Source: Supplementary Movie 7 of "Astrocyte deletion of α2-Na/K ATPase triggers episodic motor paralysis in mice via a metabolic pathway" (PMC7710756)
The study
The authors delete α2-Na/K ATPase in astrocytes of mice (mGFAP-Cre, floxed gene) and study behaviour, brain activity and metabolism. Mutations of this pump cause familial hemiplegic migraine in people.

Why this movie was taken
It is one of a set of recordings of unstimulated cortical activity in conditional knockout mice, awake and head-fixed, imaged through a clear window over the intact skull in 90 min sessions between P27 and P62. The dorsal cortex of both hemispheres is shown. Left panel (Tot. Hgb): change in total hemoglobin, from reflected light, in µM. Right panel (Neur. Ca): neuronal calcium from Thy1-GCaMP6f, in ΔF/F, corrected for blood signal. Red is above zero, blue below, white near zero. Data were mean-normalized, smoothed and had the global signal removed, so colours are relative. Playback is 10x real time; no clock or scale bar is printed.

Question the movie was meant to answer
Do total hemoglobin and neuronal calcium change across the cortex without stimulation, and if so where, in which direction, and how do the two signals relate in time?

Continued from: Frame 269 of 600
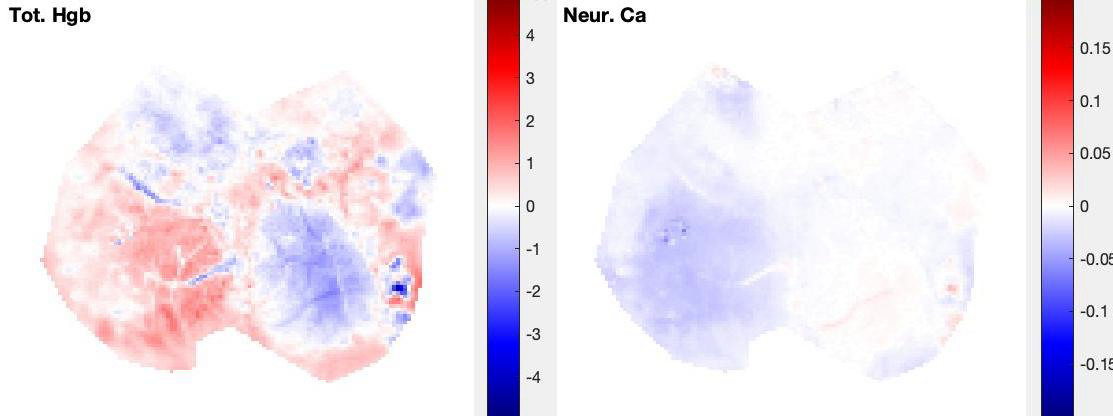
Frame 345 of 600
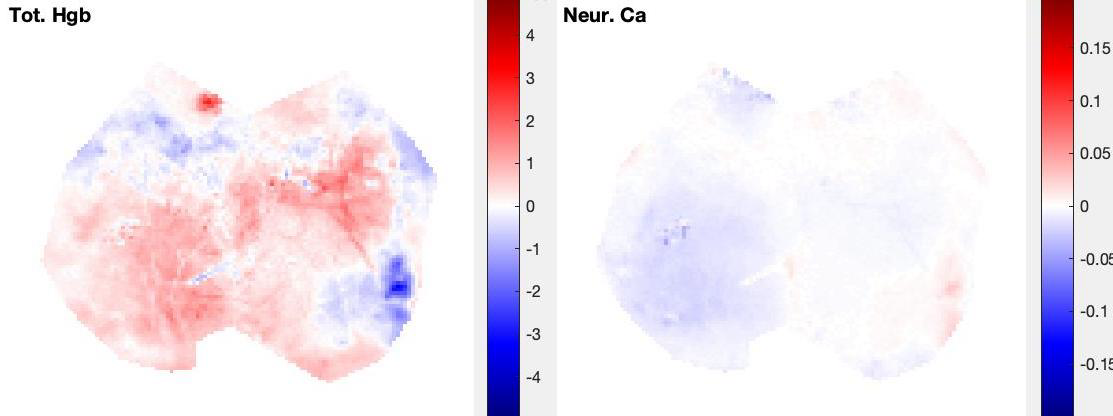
The vessels of the unswept hemisphere go through a series of brief constrictions and then mostly refill, while posterior cortex in the wave's path takes part in each at a reduced amplitude. Around frames 274, 280, 290, 304 and 325, unswept posterior blood drops by 1–2 µM for a few frames and recovers; the last drop passes −4 µM posterolaterally before medial cortex rises slightly above zero and only the lateral edge stays low. The lasting deficit there was therefore temporary. Swept posterior cortex falls with every drop, from near 0.8 to about −0.3 µM in the medial part at first and to about −0.7 in the last. Medially it follows about half of each fast change on the other side, where before the wave the two were nearly equal. Blunted arteriolar reactivity after the wave could explain this, as could a drive now acting mainly on the other side. The large surface vessel in the wave's path rises to about zero or slightly above.

Neurons behind the wave keep their calcium deficit, easing from about −0.02 to −0.013 despite these swings, as mild suppression or a shifted baseline would predict. Unswept posterior GCaMP rises faintly as blood drops and fades as it returns, again suggesting residual absorption. A small frontal spot on the swept side now exceeds 3 µM without a calcium rise, so it shows no new wave.

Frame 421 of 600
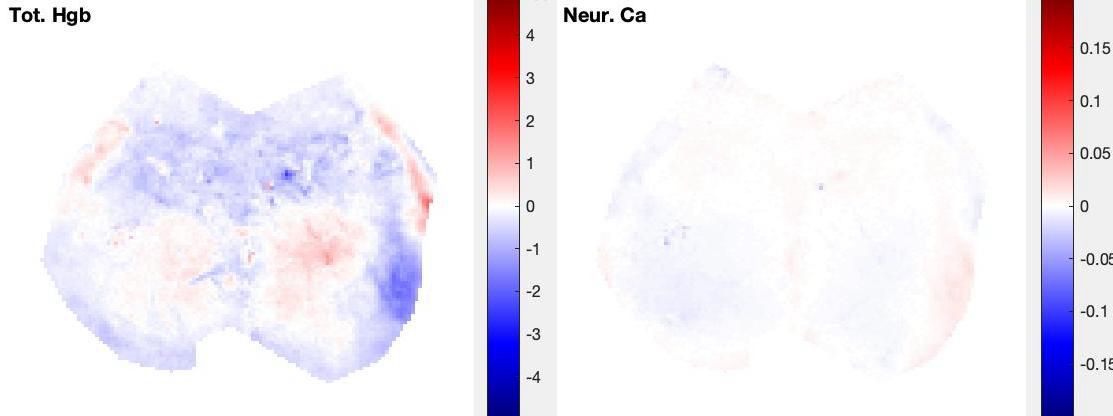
The cortex is returning toward bilateral symmetry. Blood drains from the unswept posterior hemisphere and then refills to about 1 µM or slightly more medially, making an island like the one in the wave's path, while frontal cortex on both sides stays near −0.5 µM. Swept posterior vessels lose blood in that first drop too, by about 0.5–0.7 µM medially against 0.7–0.9 opposite, and less laterally. Across this interval they follow about two thirds of the fast swings on the other side, so reactivity medially is reduced but not abolished. Both islands later shrink together. The unswept posterolateral deficit eases from about −3 µM or lower at its core to nearer −1.5, but broadens as the islands drain.

The large vessel in the wave's path loses blood again together with the midline, then partly refills. It is probably a draining vein, so its blood content need not report local small-vessel recovery.

Neurons behind the wave lose most of their calcium deficit, from about −0.013 to near zero. Local blood falls by less than 1 µM meanwhile, which could account for about a quarter of that through absorption. The rest fits slow recovery from suppression, or baseline drift. Unswept GCaMP turns faintly negative as blood rises, with vessel-shaped lines, as residual absorption predicts. No new wave appears.

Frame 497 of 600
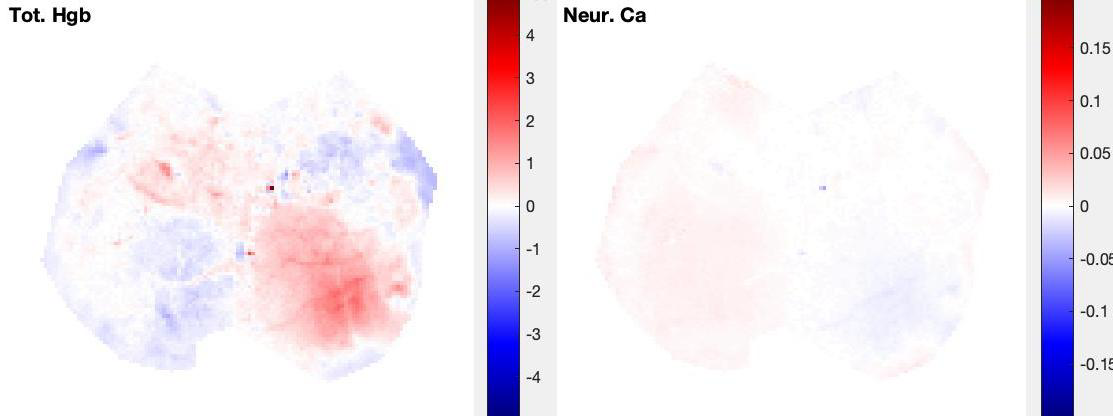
Blood vessels in the unswept posterior hemisphere engorge again without neuronal excitation, where the recording began with a larger excess, so this territory seems prone to recurrent local dilation. Its vessels fill to about 1.5 µM and the posterolateral deficit largely clears. They then drain in steps, first anteriorly to nearly −2 µM, then briefly across the whole posterior field, and within a few frames refill from a more posterolateral core to about 1.5 µM. Such rapid reversal suggests active changes in arteriolar tone.

Swept posterior vessels join the drop, falling medially from about 0.3 to −0.7 µM, and regain about half of that as the other side refills past its starting level. Over the interval their fast swings are only about 0.4 times those opposite. Either their reactivity is still reduced, or the drive is stronger on the other side; no progressive restoration shows.

Neurons behind the wave lose their calcium deficit and end faintly positive, just under 0.01. Their recovery starts before blood falls, so absorption alone cannot explain it; fading suppression or baseline drift could. Unswept GCaMP mirrors blood, turning positive where vessels drain and negative where they fill, which strongly supports residual absorption there. No second wave appears.

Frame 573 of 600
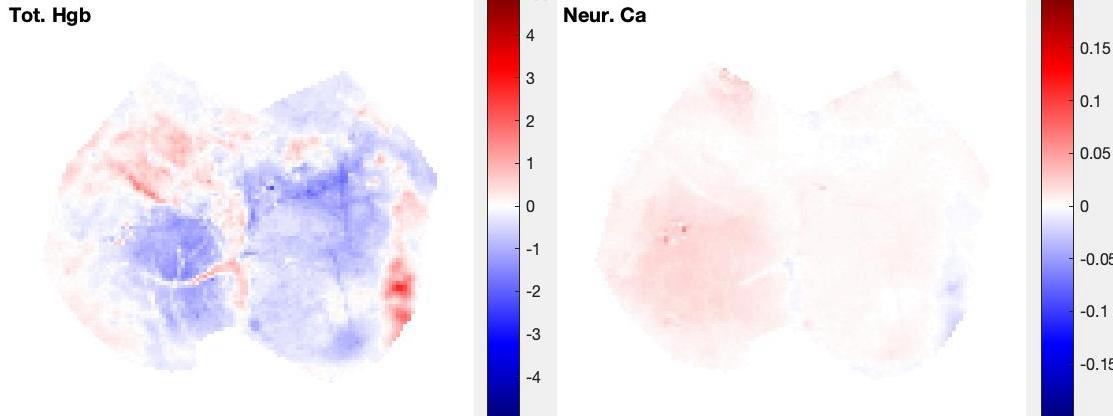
The unswept posterior vessels end their recurrent engorgement in a regional drain, again without neuronal excitation. They hold near 1.5–2 µM, interrupted by brief drops, then lose blood first in anterior and medial cortex and last posterolaterally. Most reach about −0.5 to −1 µM while the far lateral margin stays filled, above 2 µM at its core, so active constriction of separate arteriolar territories is more likely than passive decay. GCaMP there turns from faintly negative to faintly positive, except at the still-filled margin, as residual absorption predicts.

Swept posterior vessels finish refilling to near zero, then drain in steps to about −1 µM medially. They therefore share the slow course of the other side, but their fast swings remain only about a third as large, so reduced reactivity or a one-sided drive persists. Their large surface vessel stays filled along with the midline, supporting a vein draining toward the sinus.

Swept posterior neurons slowly gain calcium, to about 0.02. This rise continues while blood is still near zero, so absorption explains only part; mild rebound excitability or baseline drift could add. The frontal pole where the wave began also brightens slightly, but nothing spreads.

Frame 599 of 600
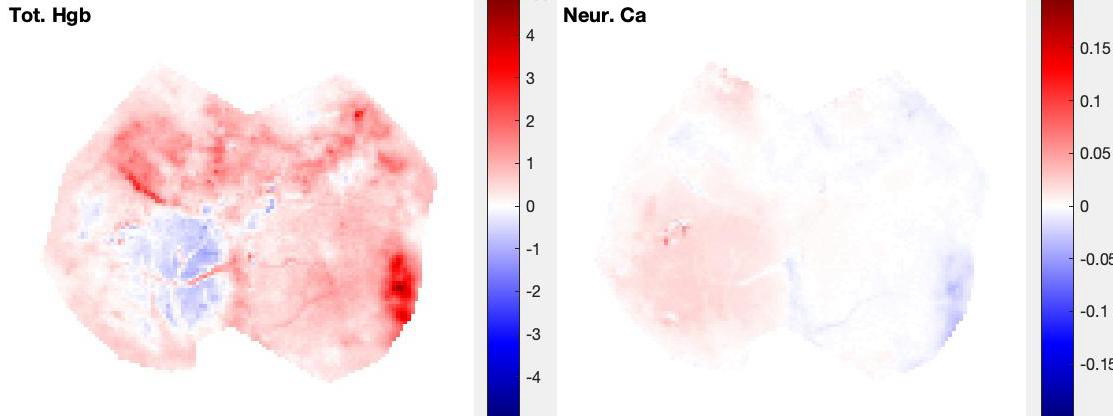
Blood vessels across both hemispheres refill without a new neuronal wave, leaving only a medial posterior island in the wave's path blood-poor. In the unswept hemisphere, posterolateral cortex fills first. At frame 580 nearly the whole hemisphere fills for about one frame, to roughly 1.5–2 µM, and ebbs; frontolateral cortex fills next, and a slower rise settles near 1 µM. Separate arteriolar territories thus probably dilate in turn, with brief shared upswings on top. The lateral margin climbs to about 4 µM, so the earlier drain only interrupted the engorgement.

The swept island eases from about −0.9 to −0.4 µM while its surroundings fill. It briefly rises above zero with the upswing at frame 580 and follows about three quarters of the fast swings opposite. Its vessels are therefore responsive again for this short stretch, and its low blood content fits lasting local tone better than lost reactivity.

Neurons in unswept cortex give no excitatory cause: GCaMP falls faintly below zero as blood rises, most clearly at the engorged margin and along vessels, as residual absorption predicts. Swept posterior calcium stays near 0.015–0.02 and extends laterally where blood is above zero, so mild rebound or baseline drift remains possible. The frontal pole's faint rise again does not spread.

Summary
Neurons, astrocytes and vessels share one regulatory loop: firing releases K+ and glutamate, astrocytes clear them, and arterioles adjust blood supply. Here astrocytes lack α2, so clearance is probably weakened, though neither substance was measured. No clock is shown; a companion recording's time axis implies that one frame is about 1 s, so the movie spans about 10 min.

From frame 1 to 77, vessels in one posterior hemisphere stay engorged, riding bilateral blood swings without neuronal activation. In frames 78–81 posterior blood drops abruptly on both sides and the engorgement ends. At about frame 84, neurons at the opposite frontal pole start a wave of calcium, which sweeps backward, stops at the midline and reaches the posterior margin by about frame 133. Vessels lose blood slightly at its edge and dilate behind it. From about frame 143 they constrict, beyond −4 µM at frames 156–192, and posterior cortex refills between about frames 215 and 255. Neuronal calcium behind the wave recovers front to back, sits near −0.02 (frames 220–300), then drifts to about +0.02. This sequence fits spreading depolarization. The unswept hemisphere engorges again, more weakly (frames 445–550 and 599), and no second wave appears.

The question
Yes, both signals change without stimulation. Calcium rises in one hemisphere and travels front to back in about 45 frames, locally exceeding 0.1 ΔF/F. If the exposed cortex is about 10 mm wide, that is roughly 8 mm/min, faster than the 3.9 (wild type) and 5.4 mm/min (heterozygous α2 mutant) measured elsewhere [PMC3121757], but this movie has no scale. At the leading edge hemoglobin dips by about 0.5 µM, then peaks about 10 frames later, above 4 µM in places, so calcium leads the dilation. Hemoglobin then falls beyond −4 µM for one to two minutes, while calcium is near baseline or mildly raised, so the late constriction is not explained by neuronal silence.

The movie answers clearly where and in which direction for the wave, and for timing within its path. Posterior blood also rose ahead of the wave, and elsewhere blood changes without excitation (frames 1, 445, 599). There calcium is inverse to blood with no lag and the same proportion throughout, so residual absorption explains it. The second calcium rise behind the wave (frames 155–180) is mostly of this kind. With no wild-type recording, none of this can be attributed to α2 loss.

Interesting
1. Vessels in unswept posterior cortex engorge repeatedly without neuronal excitation (frames 1, 445–497, 599). Astrocytic or arteriolar drive could cause this. I am confident of the pattern, not the cause. Astrocyte calcium and arteriole diameter could be imaged together in knockouts and controls, with movement and pupil tracked. This would also test whether the abrupt bilateral drain just before the wave was behavioural.

2. Swept medial posterior vessels matched about 0.9 of each fast swing on the other side before the wave, but only 0.3–0.7 afterwards (frames 201–573), without steady recovery, and about 0.8 in the last 27 frames. This could be blunted reactivity after the wave, or a one-sided drive; confidence is high for the change, low for the cause. Brief CO2 or whisker stimulation before and after waves would test reactivity.

3. Neurons behind the wave shift from mildly low calcium (frame 269) to faintly positive (frame 599), while blood explains only part. Suppression followed by rebound is possible, and a second recording with a wave shows a similar sequence. But another companion recording drifts steadily for minutes before any wave, so baseline drift is a serious alternative; confidence is low. Electrical recordings and a calcium-insensitive fluorophore would separate these. Extracellular K+ and glutamate sensors could show whether slow clearance contributes.

